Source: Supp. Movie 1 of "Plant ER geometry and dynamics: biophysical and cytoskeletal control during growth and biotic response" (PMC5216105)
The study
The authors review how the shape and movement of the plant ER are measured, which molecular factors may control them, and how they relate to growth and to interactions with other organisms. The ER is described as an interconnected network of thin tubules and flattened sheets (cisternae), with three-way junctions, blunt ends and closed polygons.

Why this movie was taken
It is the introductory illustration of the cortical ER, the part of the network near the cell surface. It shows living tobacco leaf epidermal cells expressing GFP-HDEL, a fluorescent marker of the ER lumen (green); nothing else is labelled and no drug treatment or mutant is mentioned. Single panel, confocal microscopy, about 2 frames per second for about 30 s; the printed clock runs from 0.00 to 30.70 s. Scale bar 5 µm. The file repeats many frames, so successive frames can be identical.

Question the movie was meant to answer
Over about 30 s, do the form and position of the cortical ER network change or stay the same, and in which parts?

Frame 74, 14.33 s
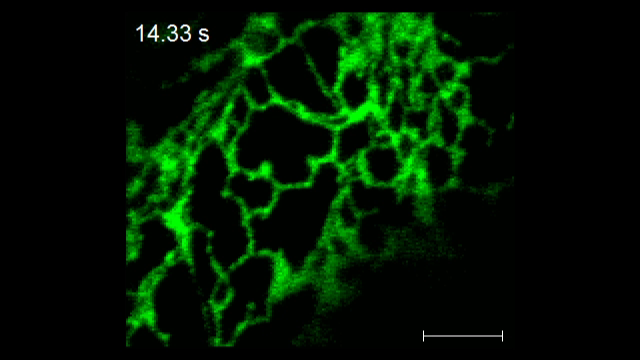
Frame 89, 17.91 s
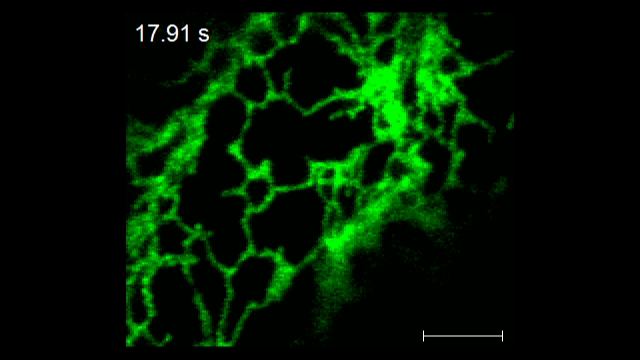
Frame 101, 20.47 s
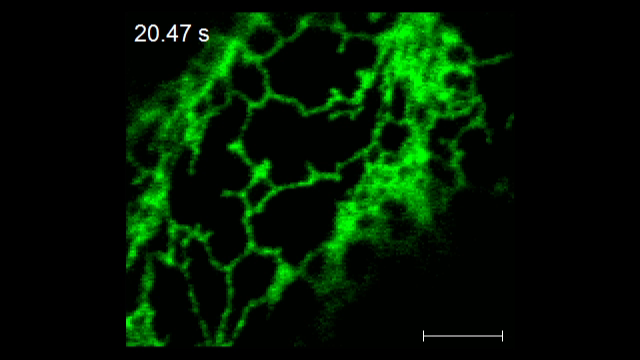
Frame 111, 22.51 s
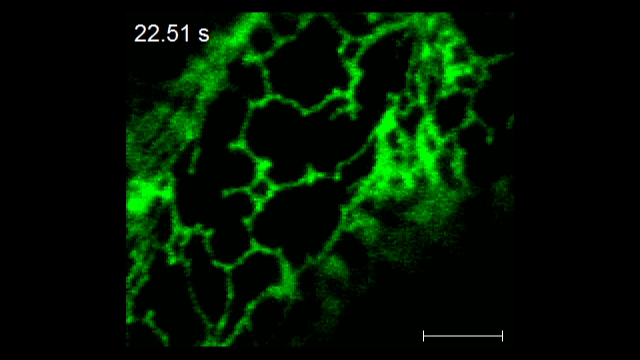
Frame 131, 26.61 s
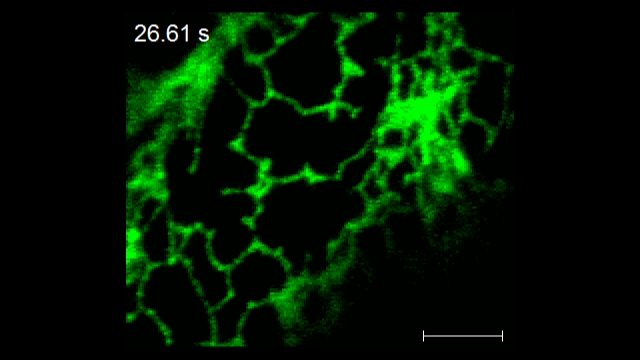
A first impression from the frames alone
Stationary blind tips are left behind by retreating ER and later become junctions, so new connections form where the tip already was. Frames show several blind ends keeping their tips (one within about 0.1 µm from about 15 to 30.7 s) while shafts and bases move. In at least one case (about 25 s) a polygon wall slides about 1 µm and takes up a stub whose tip had not advanced. Earlier, on the left, a blind tip becomes a bend in a longer tubule by 12.8 s. Plant ER is known to be moved by myosin and tethered to the plasma membrane. The inference is that many blind ends here are tethered remnants that act as capture points, rather than growing tips. This would give a way for network layout to be inherited through complete tubule turnover.

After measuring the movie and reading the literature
A few fixed ER tips become bends
In one living tobacco leaf cell, some dead-end tips of the endoplasmic reticulum stay in place for seconds while the tubules behind them slide, and some then become bends or junctions, but tips were not shown to catch other tubules more often than the rest of the network does.

The plant cortical ER is a net of tubules in constant motion with parts that stay still. The first reader proposed that many blind ends are fixed remnants, and that new connections form where such tips already are. The examples are real; the general rule is not shown.

What fails comes first. Tip sites were reoccupied no more than shafts or junctions in unselected samples. The low movement of tips as a group depends on how far the tracker may link: with a wider limit 28 of 47 tracks move more than 0.3 µm, and shuffled frames also give many tracks. No anchor marker, recoil test, drug treatment or full census of junctions was available.

What stands is a set of single histories. The blind tip left of the small polygon moved only 0.09 µm RMS from 14.8 to 30.7 s while its shaft lengthened from behind. Until about 14 s that spot was on the polygon wall, then its corner; the tip was left behind as the polygon withdrew. Of 14 distinct tips whose tracks ended in the movie, judged by eye, 6 became bends, corners or junctions without advancing, 2 were met by a passing tubule or wall, 1 was reached by an advancing branch, 3 were swallowed by dense or blurred ER, and 2 stayed or were unclear. The reader's two cases, the wall taking up a stub at about 25 s and the left tip becoming a bend by 12.8 s, are both among these. One tip in the second movie also became a bend, with labelled organelles rarely beside the tips listed there.

The reader's wording needs a correction. In three of the clearest cases the stub's own base runs up to the tip, so a dead end is lost and nothing new is connected. New connections at a still tip were 3 of 14.

The likely reading is that some points are fixed and tubules slide between them. Anchoring and the motor are inferred, not seen. The source review already states the principle: static nodes, junctions formed by extension from fixed points, lateral sliding, and blunt ends as suspected contact sites. Its Fig. 1 overlays this movie, Fig. 2 shows growth and fusion, Fig. 4 shows stills of the second movie. Related papers describe fixed nodes, hooked ER and stationary SYT1 spots; four likely key papers could not be opened. This is a modest new example of a known kind.

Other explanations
R1, base sliding under tension towards a shorter path: about 60% as the mechanism of the tip-to-bend cases; compatible with fixed points. For: shafts shorten from the base in 3 viewed cases. Against: it still needs a fixed tip.
R2, advancing tips make most new connections: cannot be excluded, about 30%. For: (340,49), and a one-frame touch at (362,72). Against: in 8 of 14 censused tips nothing grew onto the site; but long-track selection favours still tips.
R3, tips held by a stationary organelle: about 10%. Against: Golgi, mitochondrial or peroxisomal signal lay within about 0.5 µm of the 28 listed ESM 2 tracks in 0-9% of frames. One organelle type per panel; unlabelled organelles untested.
R4, tips are where tubules leave the focal plane: about 10%. No z data. Against: corner and bend reappear at the same spots.
R5, drift, repeated frames or linker artefact: under 5% for (225,192) and (332,116), which are seen directly and in kymographs; substantial for the population figures.
R6, chance overlap with streaming ER: accepted for 3 of 14 tips, not counted as capture.

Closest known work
Nearest opened: the source itself, PMC5216105 (passages). Same: junctions form as tubules slide or extend about fixed points, and blunt ends are suspected contact sites. Left as new: only the histories of individual tips in this movie (corner to tip, tip to bend).
PMC7094074 (passages plus a section): ER remodels 'around a number of fixed nodes', tobacco GFP-HDEL; no tip fates seen.
PMC4033215 (passages): persistent ER as potential anchor sites; trapped Golgi remodel ER around small ER islands; no tip tracking seen.
PMC4809892 (passages): trapped ER 'hooked' or anchored in place.
PMC5100027 (passages): SYT1 at stationary ER-plasma membrane spots; three-way junctions down 70.57% in syt1.
Could not be opened: PMC4256883 (Hamada 2014), PMC4129488 (Lin 2014), PMC5510808 (Lin 2017), and PMC2814506, the id tried for Sparkes 2009. These may hold the exact case.

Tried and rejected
Stationarity as a general property of blind tips: withdrawn, because it depends on the linking distance and the shuffled null is high. Preferred capture at tips: came out against; first pass (tip 0.585, junction 0.813, shaft 0.809 at lag 1) was contaminated by false ends, but the cleaned version did not reverse it at short lags (0.71, 0.89, 0.84). After-track occupancy near 100% not used, since a missed detection leaves the same tip. 6 of 21 viewed tracks were not tips and were dropped; 10 tracks running to the end were not in that montage. Organelle pinning not seen in ESM 2. Ten searches returned no title or opening describing stationary blind tips turning into junctions.

